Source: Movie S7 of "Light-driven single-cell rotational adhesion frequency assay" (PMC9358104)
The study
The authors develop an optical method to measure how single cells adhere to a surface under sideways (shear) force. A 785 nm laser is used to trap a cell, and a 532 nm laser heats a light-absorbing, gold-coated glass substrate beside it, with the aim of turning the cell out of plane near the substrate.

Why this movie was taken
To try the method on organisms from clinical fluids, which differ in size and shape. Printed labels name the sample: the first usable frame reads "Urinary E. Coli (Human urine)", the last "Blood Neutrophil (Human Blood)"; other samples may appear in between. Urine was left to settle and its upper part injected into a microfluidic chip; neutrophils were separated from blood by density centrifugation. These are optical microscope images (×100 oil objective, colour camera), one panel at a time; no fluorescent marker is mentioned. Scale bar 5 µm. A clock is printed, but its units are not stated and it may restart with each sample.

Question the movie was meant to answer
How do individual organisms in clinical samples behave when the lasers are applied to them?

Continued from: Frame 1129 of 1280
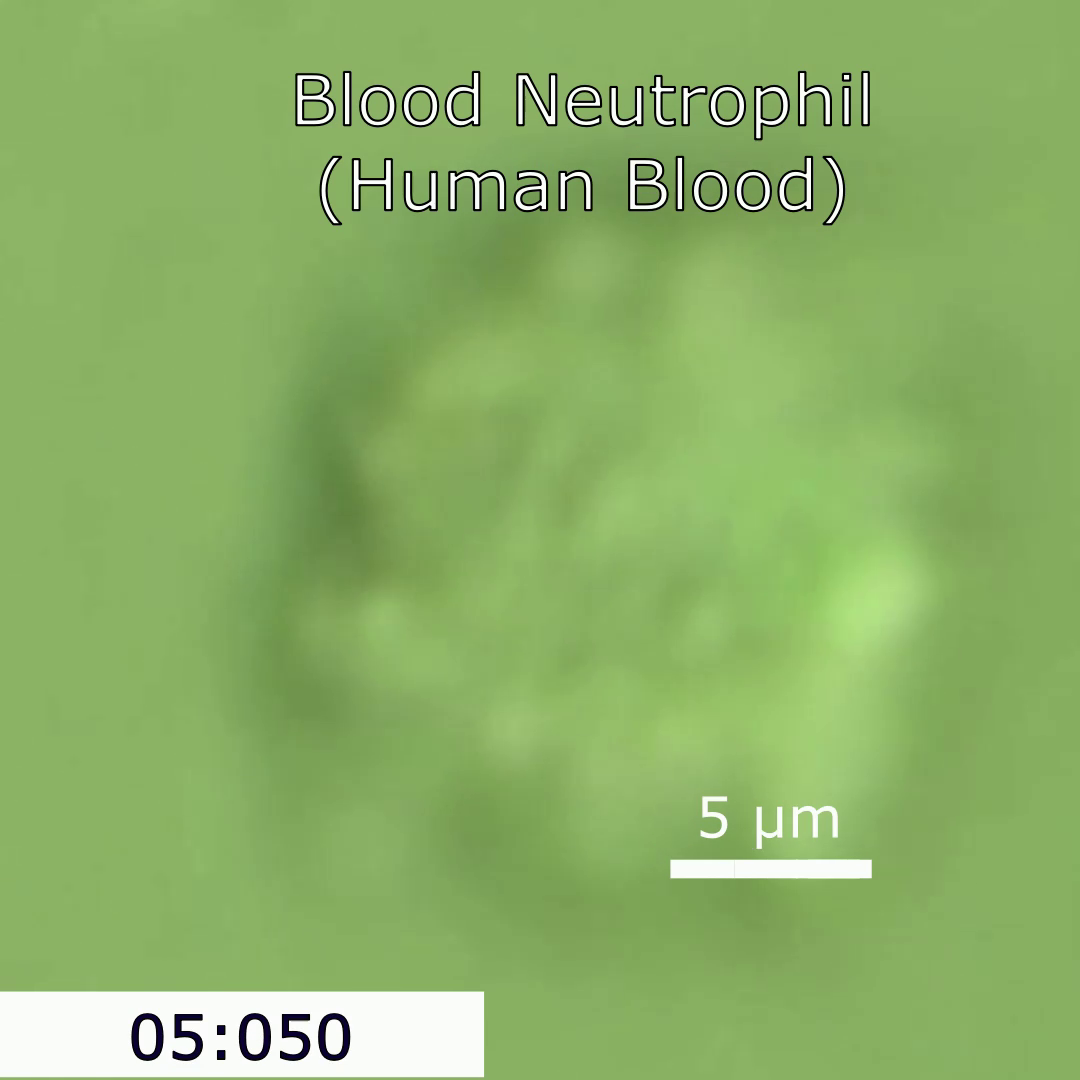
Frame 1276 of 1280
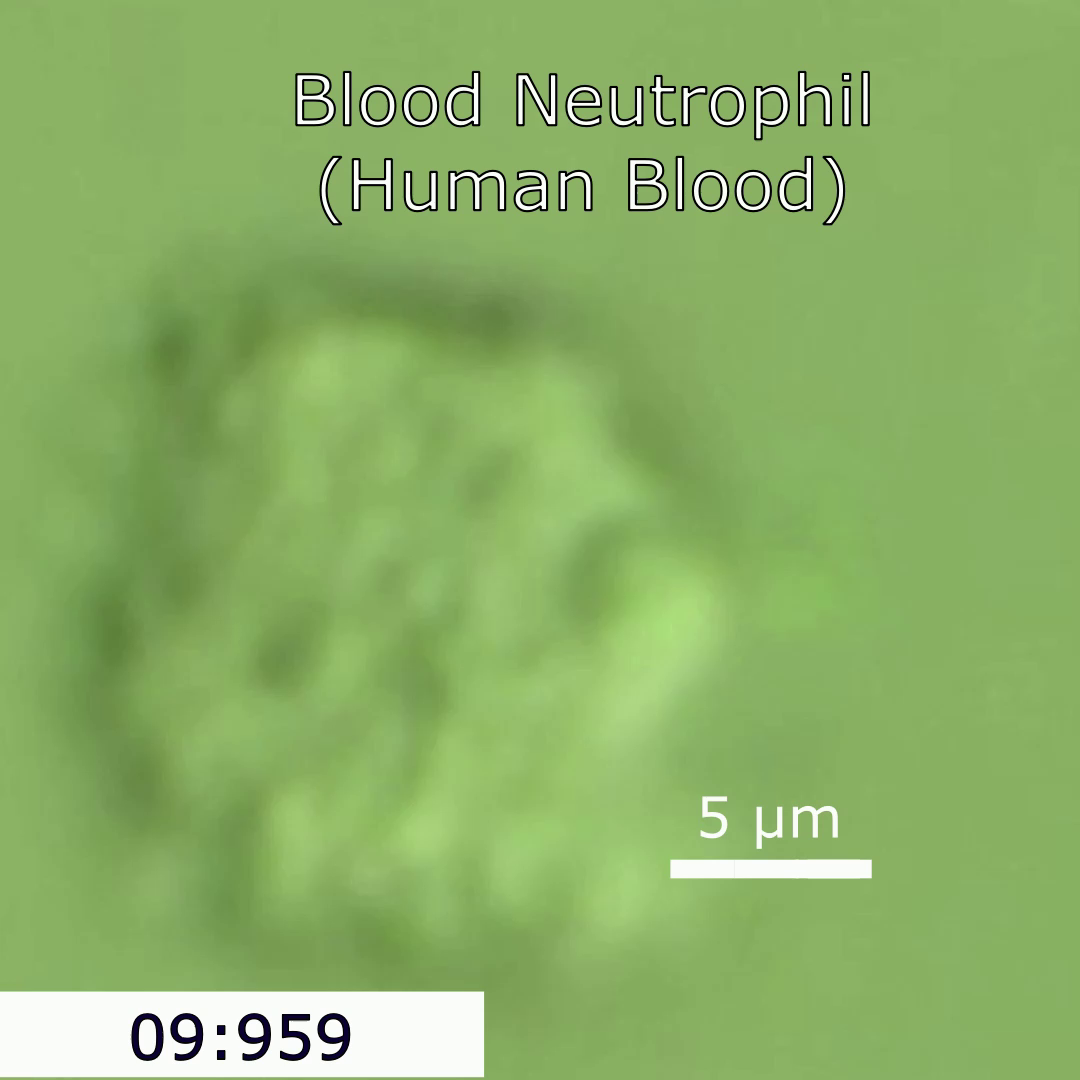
The neutrophil is carried partly off the presumed 532 nm spot while it goes on turning, and a rounded lobe appears at the rim facing the spot. The cell barely moves until about 06:7, then shifts roughly 3-5 µm away by 08:4 and slows. At about 2-3 µm/s, if the clock is in seconds, this far exceeds neutrophil crawling, which averaged 21 µm/min (about 0.35 µm/s) in blood from healthy people (PMC6177179). Heating-driven flow or the trap could carry it, but a stage move is possible because no other particle gives a reference.

The lobe starts as a small knob at about 07:4, is a pointed projection by 07:7 and a smooth, rounded body about 4 µm across by 08:8-09:1, lit by the spot but refractile in its own right. It sweeps aside and fades by about 09:5 as another lobe shows farther along the rim. A bleb, where membrane lifts off the cortex, would give this smooth outline, perhaps promoted by heating; a pseudopod is possible. The quick disappearance suggests turning or focus change more than retraction.

The surface relief again moves mostly toward the spot, opposite to the cell's shift, so my remark that turning had slowed holds only for that moment. Cell width stays near 15 µm, with no sign of spreading; adhesion strength remains unmeasured here.

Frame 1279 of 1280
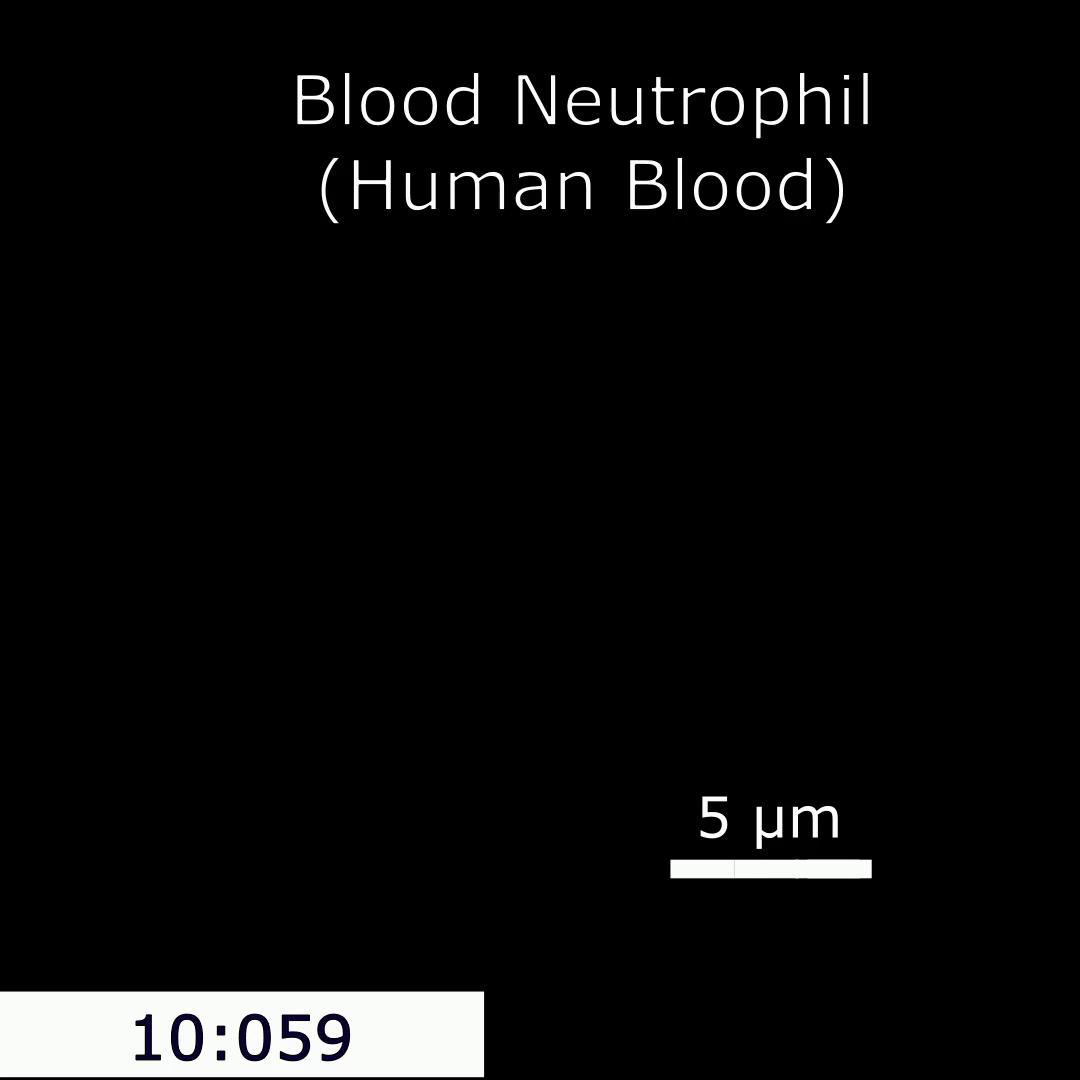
The neutrophil's record ends here, because the image goes black within two frames while the label, scale bar and clock remain. This is the end of the footage, not lysis or detachment, so whether the cell went on turning, stuck or recovered is unknown.

It was last seen intact, about 15 µm wide, still granular and folded, beside the presumed laser spot. Those 10 clock units give no sign of rupture or spreading, but they are too short to exclude delayed heat damage or activation.

The clock advances about 0.1 unit per three frames, as a seconds counter would at 30 frames per second. Companion movies of this study that are titled real time carry the same clock running at the same pace, so seconds are likely, and my speed arguments against crawling and ruffling then hold.

Across the samples, the yeast gave the clearest out-of-plane turning, rolling about its long axis with a repeating granule pattern, and the neutrophil rolled more slowly and unevenly. The *E. coli* and the filament mainly pivoted in plane, although a smooth rod could spin lengthwise unseen. None of the sequences measures adhesion strength.

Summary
Trapping light and heat-driven flow act on cells whose coats, shape and contacts set how they respond. The walled microbes keep rigid shapes, while the neutrophil's membrane and actin cortex can deform. The printed clock restarts with each sample; it runs like a seconds counter.

The *E. coli* (frames 76-373) swung about 100° in plane by frame 229 while sliding along a stationary bright point, probably the laser focus, then rocked there through 20-25°. The target yeast (376-676) swung counterclockwise in plane in two steps, and also rolled about its long axis roughly once per 0.8 clock units: its granule pattern repeated inside a steady outline. A neighbouring yeast kept its pattern, rotated the opposite way in plane and approached.

In the third sequence (679-973), the filament levelled by 01:9, swung about its end near the bright spot around 04:8-06:4, and left the spot by 08:2 with its companions. One yeast of the touching pair began to tip up.

The neutrophil (976-1276) rolled from the start, its upper face moving toward the presumed laser spot. It shifted roughly 3-5 µm from the spot between 06:7 and 08:4 and showed a rounded lobe at the rim (about 07:4-09:5). Black frames end the record.

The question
The movie answers this partly. Cells reorient at the presumed laser focus, each differently. The yeast rolls steadily about its long axis while pivoting in plane (376-676), the best evidence for driven out-of-plane turning. The neutrophil also rolls, more slowly and unevenly (976-1276): a dark pit can be followed from the rim onto the upper face. *E. coli* swivels then rocks (76-373) and the filament swings about one end before slipping away (742-973); neither clearly turns out of plane, though lengthwise spin of a smooth rod would not show.

The neighbouring yeast, away from the focus, does not show the rapid repeating roll, which ties the rolling to the trapped position. No laser on/off mark is shown, so trapping, heat-driven flow and stage movement cannot be fully separated. Rolling argues against firm adhesion at those moments, but adhesion strength is not measured.

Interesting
1. The two yeasts came together, stayed touching and slid around each other (frames 676-895), and one then tipped toward an end-on view. Weak wall adhesion, perhaps through mannoproteins, could hold them, but flow or optical attraction could too. Contact is clear; adhesion is uncertain. Switching the lasers off, then adding competing sugars or pulling the pair apart with two traps, would test this.

2. The filament is about 8 µm long, tapers at both ends and lacks visible septa (frame 733). A filamentous or fusiform bacterium, perhaps stressed by antibiotics, or an elongated fungal cell could look like this. My confidence in any identity is low. Gram and calcofluor-white staining, DNA staining and sequencing would separate them.

3. The neutrophil begins with rounded projections on opposite sides (frame 976) and later shows a smooth lobe about 4 µm across facing the laser spot (around frame 1243). These could be blebs or pseudopods, perhaps reflecting isolation stress or laser heating, or older projections carried round by rolling. I am confident of the lobe, not of its cause. Membrane and F-actin imaging, with unheated controls and later viability and activation assays, would test this.

